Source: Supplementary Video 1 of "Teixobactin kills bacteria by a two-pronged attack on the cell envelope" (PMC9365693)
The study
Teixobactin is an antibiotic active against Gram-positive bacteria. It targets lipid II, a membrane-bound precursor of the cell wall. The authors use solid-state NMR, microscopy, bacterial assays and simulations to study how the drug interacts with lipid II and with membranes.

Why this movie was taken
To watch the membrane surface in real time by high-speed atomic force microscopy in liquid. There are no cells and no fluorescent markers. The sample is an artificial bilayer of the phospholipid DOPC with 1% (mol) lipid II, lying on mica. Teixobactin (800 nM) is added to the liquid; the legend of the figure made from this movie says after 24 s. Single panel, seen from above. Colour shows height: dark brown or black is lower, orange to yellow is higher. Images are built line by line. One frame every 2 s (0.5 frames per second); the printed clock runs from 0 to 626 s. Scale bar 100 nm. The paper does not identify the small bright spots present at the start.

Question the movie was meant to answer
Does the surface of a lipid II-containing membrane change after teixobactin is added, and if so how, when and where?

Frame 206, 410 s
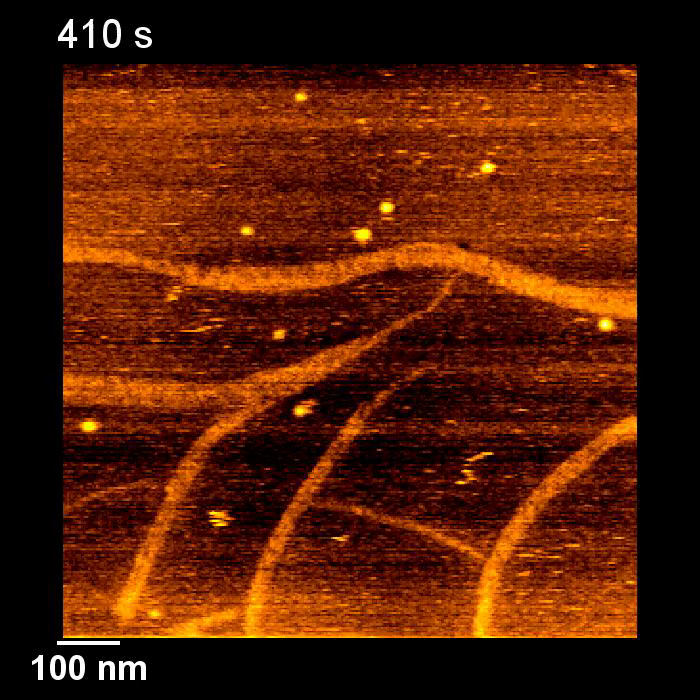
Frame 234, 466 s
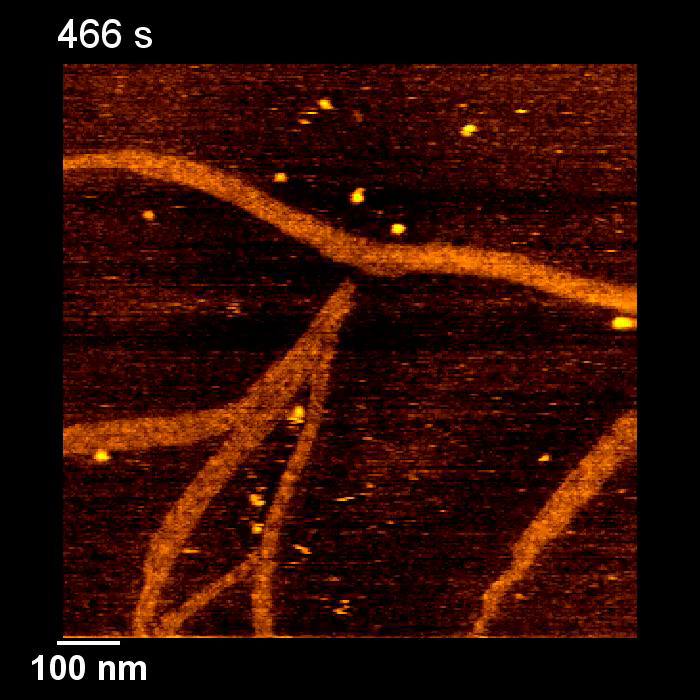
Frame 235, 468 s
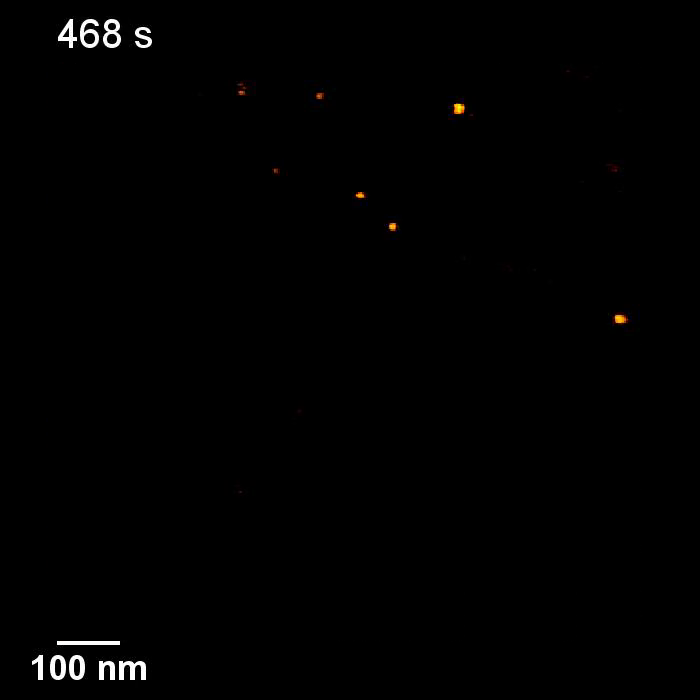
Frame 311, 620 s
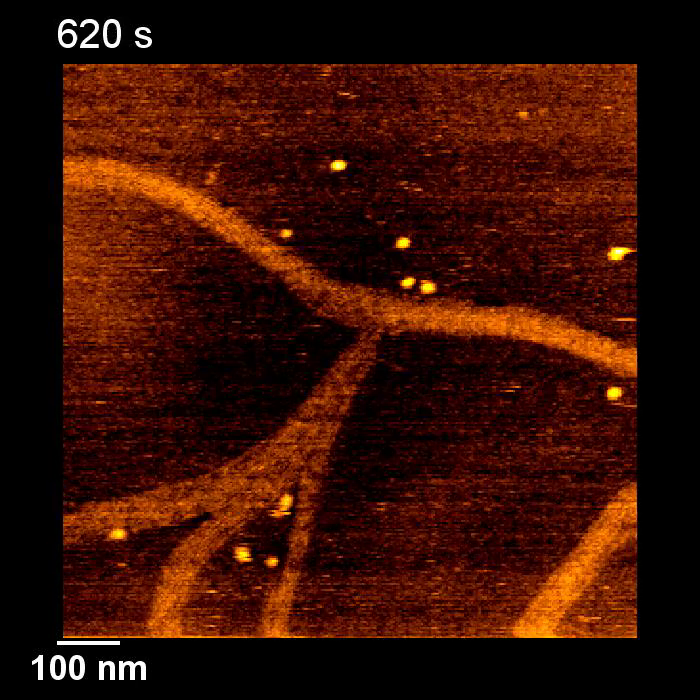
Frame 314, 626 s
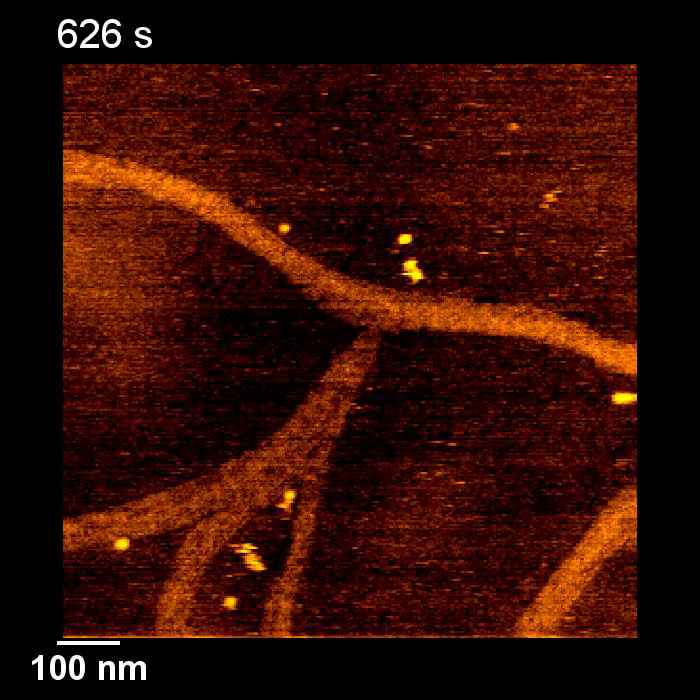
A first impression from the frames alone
Fork zipping seems to stop at a particle lodged in its crotch. Seen: a tall particle lies just inside the crotch of the two legs at 428, 446, 464, 466, 620 and 626 s. A particle in nearly this place can be followed back through 392 and 342 s, so it was probably there before the fork closed around it. The notes record the stem lengthening from about 160 to 250 nm between 482 and 506 s and then changing little. At 620 s the particle is again just below the crotch. After allowing for the field displacement it may sit some tens of nm further down the fork than at 466 s. Inference: lateral zipping may push a loosely held particle ahead of it and stop when particle drag or bundle bending balances the adhesion. A stalled fork would then give a rough measure of fibril-fibril adhesion.

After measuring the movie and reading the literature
Closing fibril fork pauses at a trapped speck
In one fork, two bundles of antibiotic fibrils zip together until they reach a small unidentified speck and then stay there for about two minutes, but the same fork had also paused with no speck in contact, and in a second movie the sheet closes past a speck while an empty gap beside it lasts longer, so the speck is not shown to be the cause.

What counts against the idea comes first. The first reader proposed that a zipping fork of teixobactin-lipid II fibrils stops because a particle is stuck in its crotch. The tests this needs are: crotch and particle stop together; forks without a particle do not stop; and moving the particle restarts zipping. The third cannot be done on a movie. The second came out mostly against. The first came out partly for.

Against: from about 460 to 500 s the crotch stood 30-60 nm above the particle and did not advance, with empty slit between them. The neighbouring empty fork also paused for about 60 s. In Video 2 the slit that ended on a particle closed at about 166-171 s and left the particle inside the sheet, while an empty pocket a few tens of nm away stayed open to 211 s in the same frames. An untouched patch of sheet, measured alongside, showed no such dark signal apart from two windows. So pauses do not need particles, and a particle does not stop closing for good.

For: between 500 and 510 s the slit closed to about 25-30 nm from the particle's centre, near contact, and stayed at 16-41 nm to the end, apart from 577-601 s, which is too noisy to read. At that moment the particle moved about 23 nm relative to particle L, while particle R moved 9 nm or less apart from one reading. The fork's right edge swung about 10 nm near the crotch and hardly at all lower down, so the particle was not simply carried by the leg. Afterwards the empty fork went on by 50-70 nm, with 15-20 nm error, while the occupied crotch stayed.

What is seen is therefore 1 of 1 occupied fork that rests near its particle for about 115 s, and 1 of 2 particles examined in Video 2 that ends a slit for about 50 s. Cause and mechanism are untested. Contact is below the resolution, the tip could have moved the particle, and no stiffness, drag or force is known, so an adhesion value cannot be taken from the fork.

The source paper reports lateral association only; its Fig. 2a shows the particle just outside the boxed area without comment. Zippers that stop at a force balance, and obstacles that hold filaments, are known for axons, and zipper-like fibril association from another HS-AFM study.

My reading, as inference: stepwise zipping with a possible small local hold by the particle, about 45% for this fork. It is a real sight with an ordinary explanation close at hand.

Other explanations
1. Ordinary stepwise zipping that stops at a force balance or by substrate friction, with the particle there by chance. For: pre-contact pause, empty-notch pause, longer-lived empty pocket in Video 2, axon zipper model. Against: the stop coincides with the particle and P moves then. About 40%.

2. Particle sticks to the fibril edge and is carried. For: P stays beside the bundle. Against: P moved about 15 nm in x while the leg edge moved 2-10 nm, and the crotch-P distance changed by 30-40 nm. Sliding along the edge is not excluded. About 10%.

3. Scan or display effect: blur of a tall object hides the last 10-15 nm of slit; the tip may push the particle. It cannot close a 60-nm dark slit in 10 s. About 5% for the whole event; for the size of the step it is open.

4. Material used up: would stop all growth. Against: the empty notch still advances after 510 s. Low.

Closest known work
Nearest opened: PMC5478281, axon zippering (passages). Vertices move until adhesion and tension balance, S = 2T(1-cos(beta/2)), with friction on moving vertices; an 'immovable obstacle' prevents one path from straightening. Same: zippers stall by force balance, and obstacles hold filaments. Differs: axons at micrometre scale; I found no particle in a zipper crotch there. PMC2951901, lithostathine HS-AFM (opened, passages): zipper-like lateral association; no arrested fork found. PMC12912973, RolA hydrophobin HS-AFM (opened, passages): pauses are of end growth. PMC9365693 (opened): the source, lateral association only. PMC4699001, axon zipper abstract: search result only. A direct search for zipping stopped by a trapped particle gave no match among its eight results. What is left as new: one teixobactin-lipid II fork resting near a particle, with cause unproven.

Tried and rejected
Single-particle registration as a fixed frame: particles move tens of nm against each other. Component-based crotch finder: merged with the particle. Two empty-notch measures leaked; replaced by a valley trace. First reader's 'pushed some tens of nm by 620 s': cut to the 23-nm step, since the later shift is shared with R. In a check several leg-edge readings jumped to about 476 nm (finder failure) and were dropped; the 126 s window in Video 2 is smeared by a field jump. Adhesion gauge: rejected. My earlier statement that holes in Video 2 last tens of seconds is now measured and lowers the probability. Not possible: moving the particle, or statistics over many occupied and empty forks.

